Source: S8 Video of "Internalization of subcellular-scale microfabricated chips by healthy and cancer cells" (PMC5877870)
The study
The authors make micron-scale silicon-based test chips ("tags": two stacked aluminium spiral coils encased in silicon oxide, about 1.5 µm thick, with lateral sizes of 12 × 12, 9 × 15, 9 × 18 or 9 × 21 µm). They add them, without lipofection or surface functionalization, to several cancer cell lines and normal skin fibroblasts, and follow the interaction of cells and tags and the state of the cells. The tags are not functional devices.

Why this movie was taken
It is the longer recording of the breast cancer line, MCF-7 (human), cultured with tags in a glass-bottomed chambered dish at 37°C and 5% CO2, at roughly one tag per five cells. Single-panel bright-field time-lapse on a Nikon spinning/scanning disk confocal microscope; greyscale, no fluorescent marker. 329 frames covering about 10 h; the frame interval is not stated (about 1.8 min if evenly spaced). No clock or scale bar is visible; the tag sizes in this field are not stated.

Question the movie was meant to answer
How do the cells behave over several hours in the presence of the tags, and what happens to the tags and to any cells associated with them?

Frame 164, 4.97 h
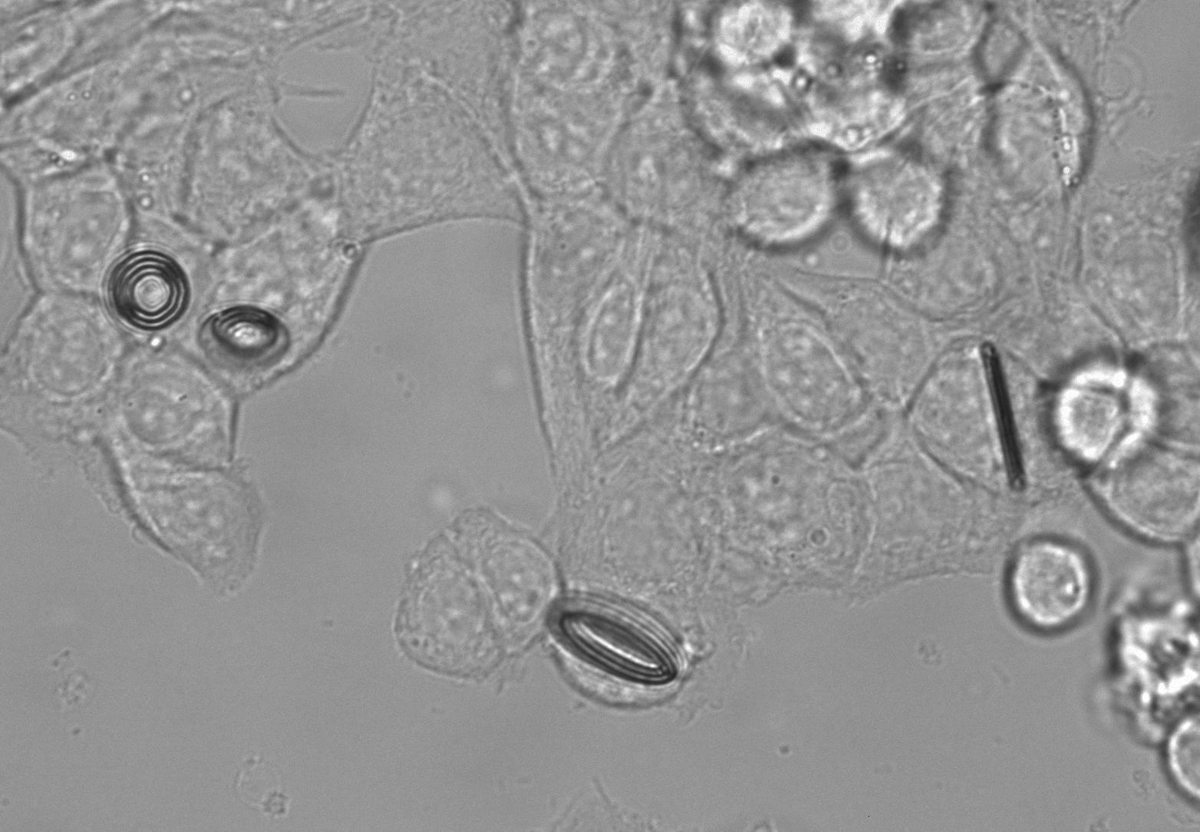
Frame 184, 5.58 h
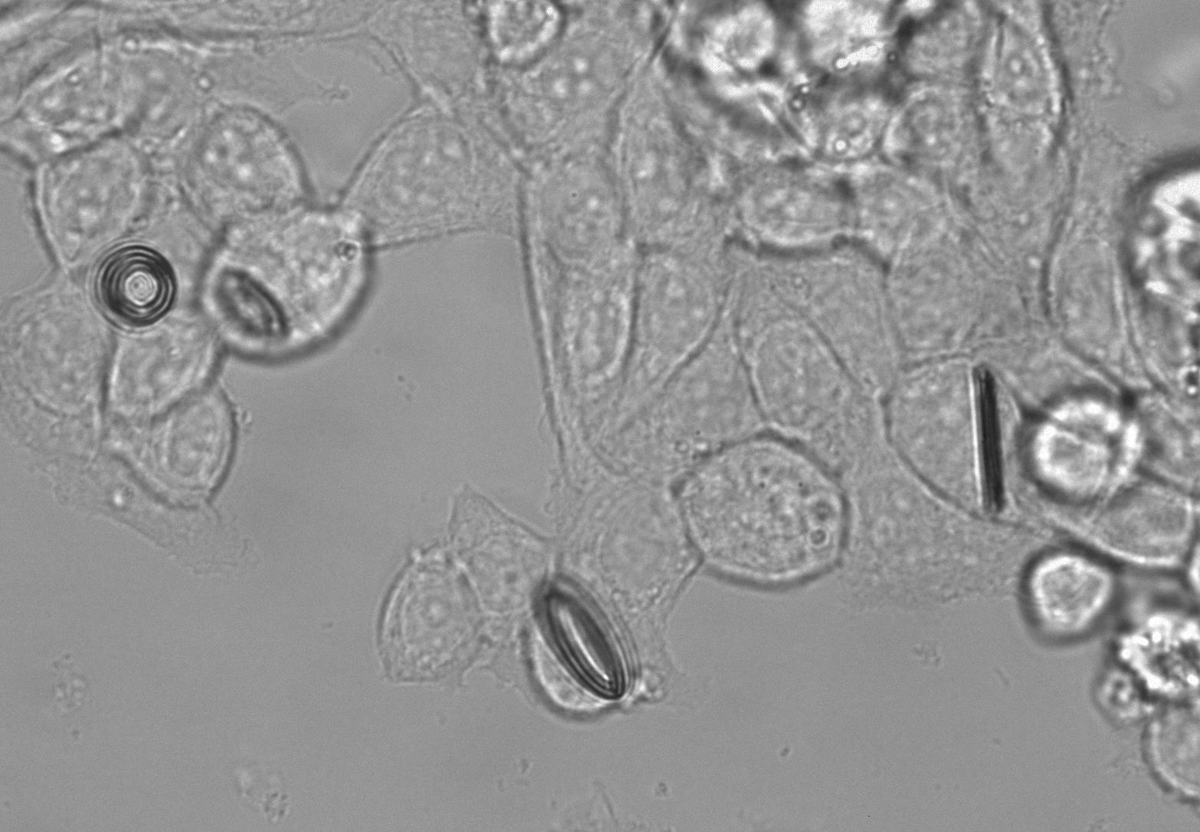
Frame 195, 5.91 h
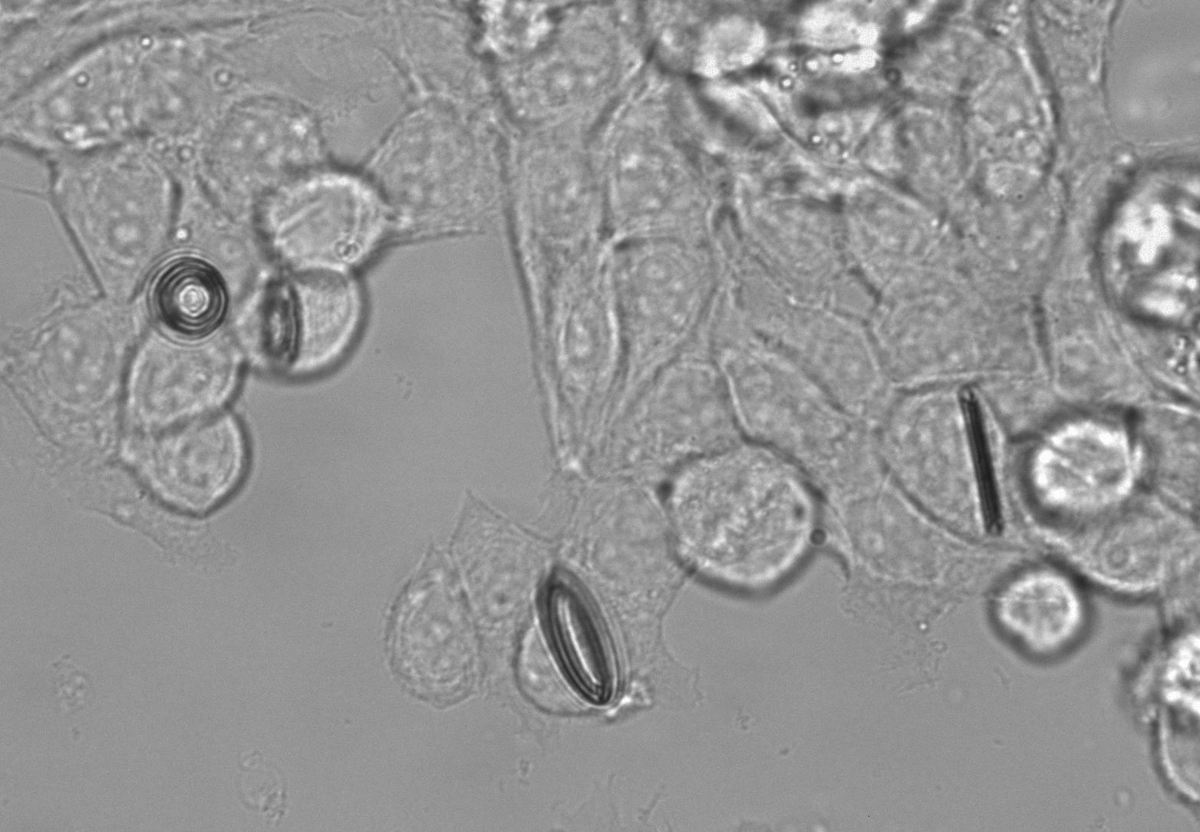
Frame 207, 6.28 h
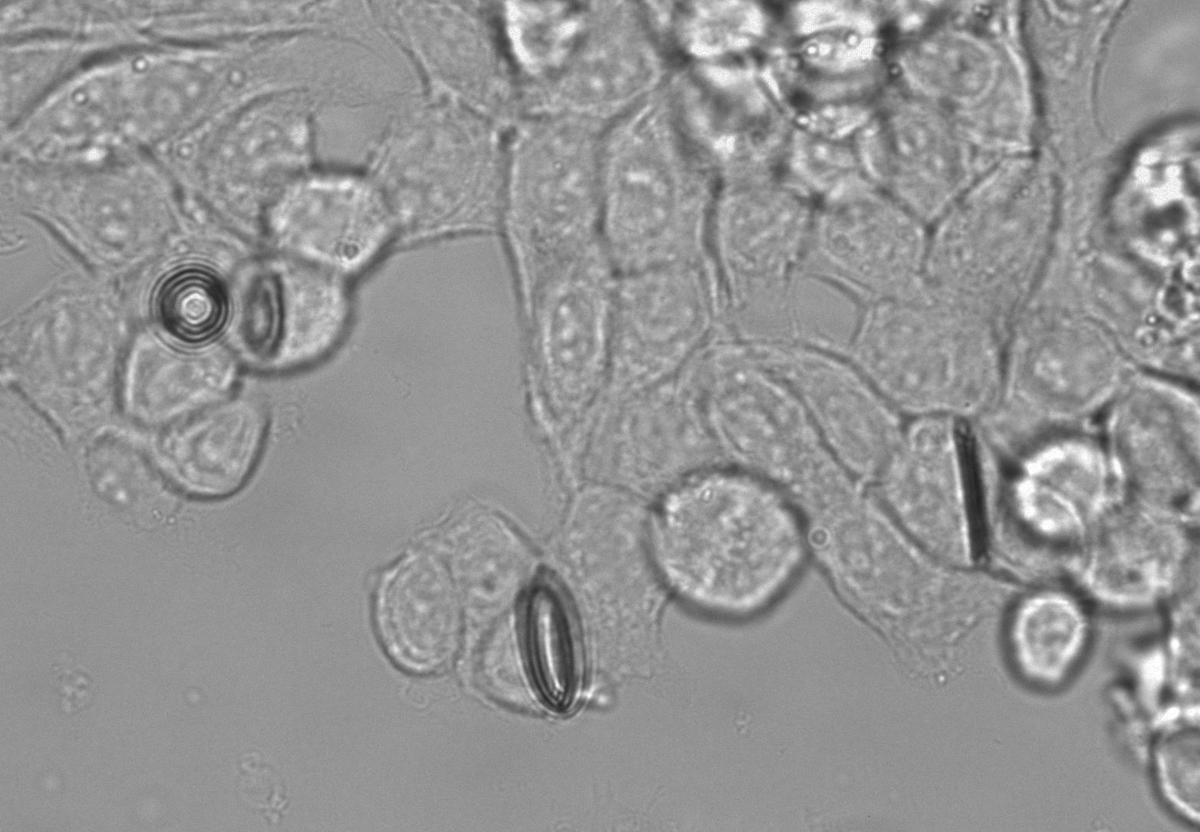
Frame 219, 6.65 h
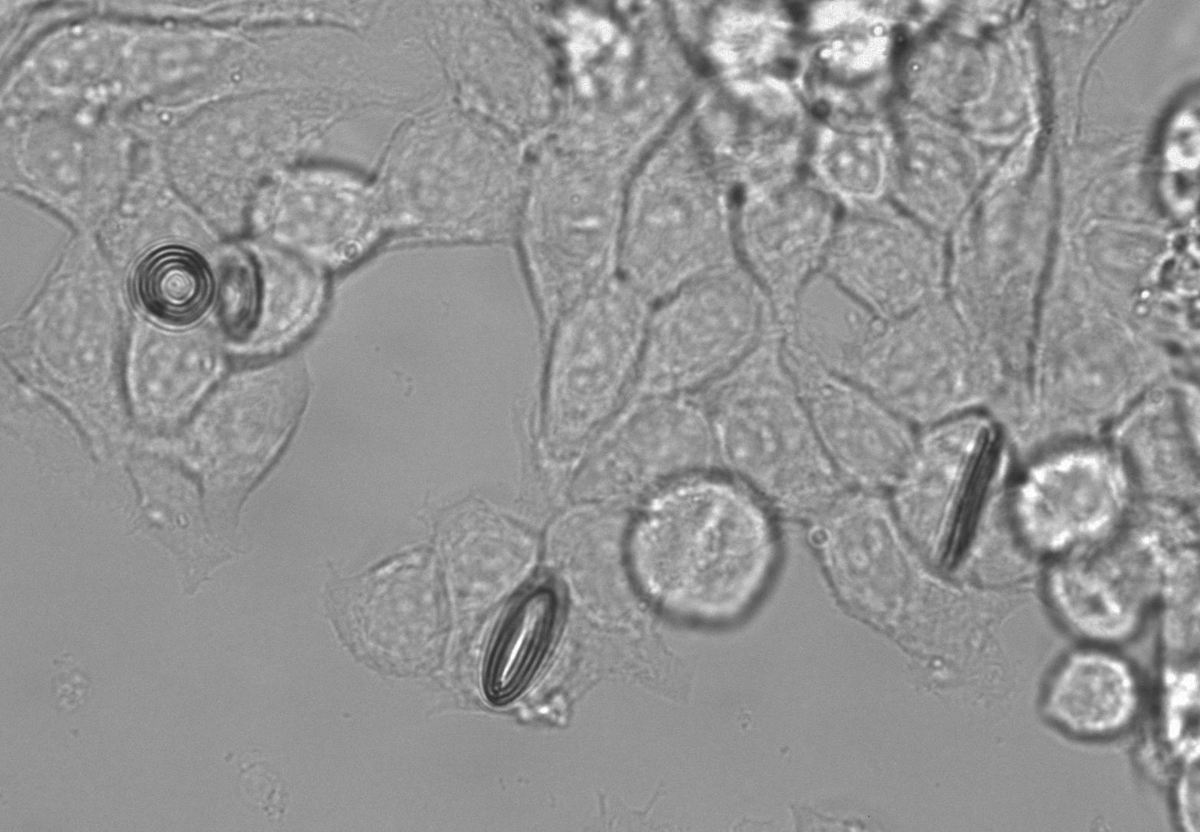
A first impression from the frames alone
A tag-carrying cell divides on a short rounding-to-furrow schedule and one daughter receives the whole tag. Seen: the cell domes from about 5.3 h, a waist appears at 5.67 h, and there are two bodies by 5.70 h. The tag lies toward the lower-left part of the mother, not across the waist, and swings from oblique to upright as the furrow forms, entirely in the lower daughter. Inference: a rigid object comparable to the cell's own width can be carried through cytokinesis if it lies off the furrow plane. The swing may report spindle elongation or ring contraction. Chromosomes are not visible, so division is read from shape.

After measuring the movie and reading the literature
Chip-carrying cancer cell divides; one daughter keeps it
A breast cancer cell carrying a 12-micron silicon chip rounds up and splits in two, and the whole chip goes with one daughter after turning by about 80 degrees, a turn that starts before the cell begins to pinch.

The question was whether a cell carrying a rigid chip divides here, how the chip behaves, and whether that is new.

What cannot be tested comes first. The movie has no chromatin or membrane label, so correct segregation, abscission and the tag's position inside the cell are not shown, and neither is the force that turns it.

The division is real by shape, once in this movie. One outline holds the tag from about frame 100 to 186; it domes at 172-176, has a waist at 187 and is two bodies at 188. Both flatten and persist. The upper body was not a neighbour. An untagged cell passes through the same shapes with visible bands like chromatin plates. The furrow closes beside the tag's upper tip and all of the tag stays on the lower side.

The swing is real. The angle falls from 78 to 47 degrees between 172 and 184, before any waist, then to about 0 by 192. So half of it belongs to rounding. The fast part, up to 7.8 degrees per frame, coincides with furrowing, but the same tag later reached 6.8 without dividing. One event cannot separate passive re-orientation, spindle or ring forces, and tumbling.

'Short schedule' is not supported: doming to waist took 11-15 frames; two untagged cells took about 10-13 and 60.

Across movies, 3 of 3 tagged cells that clearly furrowed (S8, S5, S7) put the whole tag on one side. In S7 and S5 the tag overlaps the waist first, so lying off the furrow plane is not required in projection, though projection cannot prove that the tag crossed the ring. In S5 the tag-bearing daughter spreads afterwards; in S7 inheritance becomes unclear after about frame 250 because tags overlap. Against any claim of normal division, two other tagged cells rounded without a clear furrow, one in S8 cut off after about 29 frames and one in S7 for 115 frames or more. The three divisions were those the authors picked out. The count supports inheritance by one side when division occurs, not a success rate.

The source paper names this division and those in S5 and S7. Its Figs 4 and 5 and supplementary files s017-s021 show uptake, viability and snapshots, no division. The nearest outside paper reports a Ni barcode that stayed with one HeLa daughter. Fibres of about 20 um can lodge in the ring and cause binucleation. What is left is an angle trace from one cell and two overlaps with the waist: a lead, not a result.

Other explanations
1. Upper body was a neighbour, no division: against, one outline up to 186. About 3%.
2. Tag on or under the surface, or in the touching neighbour: against, it turns and travels with the daughter and cell material is visible on both sides; for, bright field cannot exclude it. In S6 a tag in a neighbour turned little while the adjacent cell divided. About 10-15%.
3. Spindle elongation or contractile ring as sole cause of the swing: against, 37 deg precede the waist. Below 10%; as a contributor to the fast part about 35%, untested.
4. Ordinary tag tumbling: for, 6.8 deg/frame outside division and n = 1. About 30%.
5. Tag shortens division: no support; untagged cells differ from each other more. Tag delays or blocks division: not excluded, since 2 tagged cells stayed round without a clear furrow, though it is not shown that they were in mitosis.

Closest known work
PMC5877870 (source, passages read): same event, reported as a successful division.
PMC8446022 (passages read), the nearest outside paper: HeLa cell with a 10 x 6 x 1 um Ni barcode divides comparably to controls and 'the chip remained with one daughter cell'. Same result, smaller chip; no orientation or furrow data in the passages read.
PMC4910772 (passages read): labelled cells; ~5 um nanotube fibres move to a daughter at anaphase, ~20 um fibres stay in the contractile ring and cause binucleation; cites 15-50 um crocidolite fibres trapped in the ring. Differs: thin fibres, not wide plates.
PMC7835369 (passages read): orientation of intracellular laser disks over 2 h, so rotation inside cells is known; searched terms returned nothing on division.
PMC5355243, PMC4891019 (abstract openings only): asbestos and cytokinesis failure.
Left as new: only the angle trace through one division, and wide plates overlapping the waist in two events.

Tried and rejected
Phase-correlation drift correction: shifts dominated by stage jitter, not used; angles do not need it. A looser dark threshold merged the tag with the cell rim at 188-198, so a stricter one was used; bad fits were cut by axis length or elongation. Angles are unreliable when the disc is face-on (140-150, about 250-290) and were filtered. The other two tags gave no rate comparison: one near face-on, one not segmented. Division-time comparison between movies dropped: frame intervals unknown. The claim that tagged cells generally divide normally was dropped after the rounded S7 cell was checked.

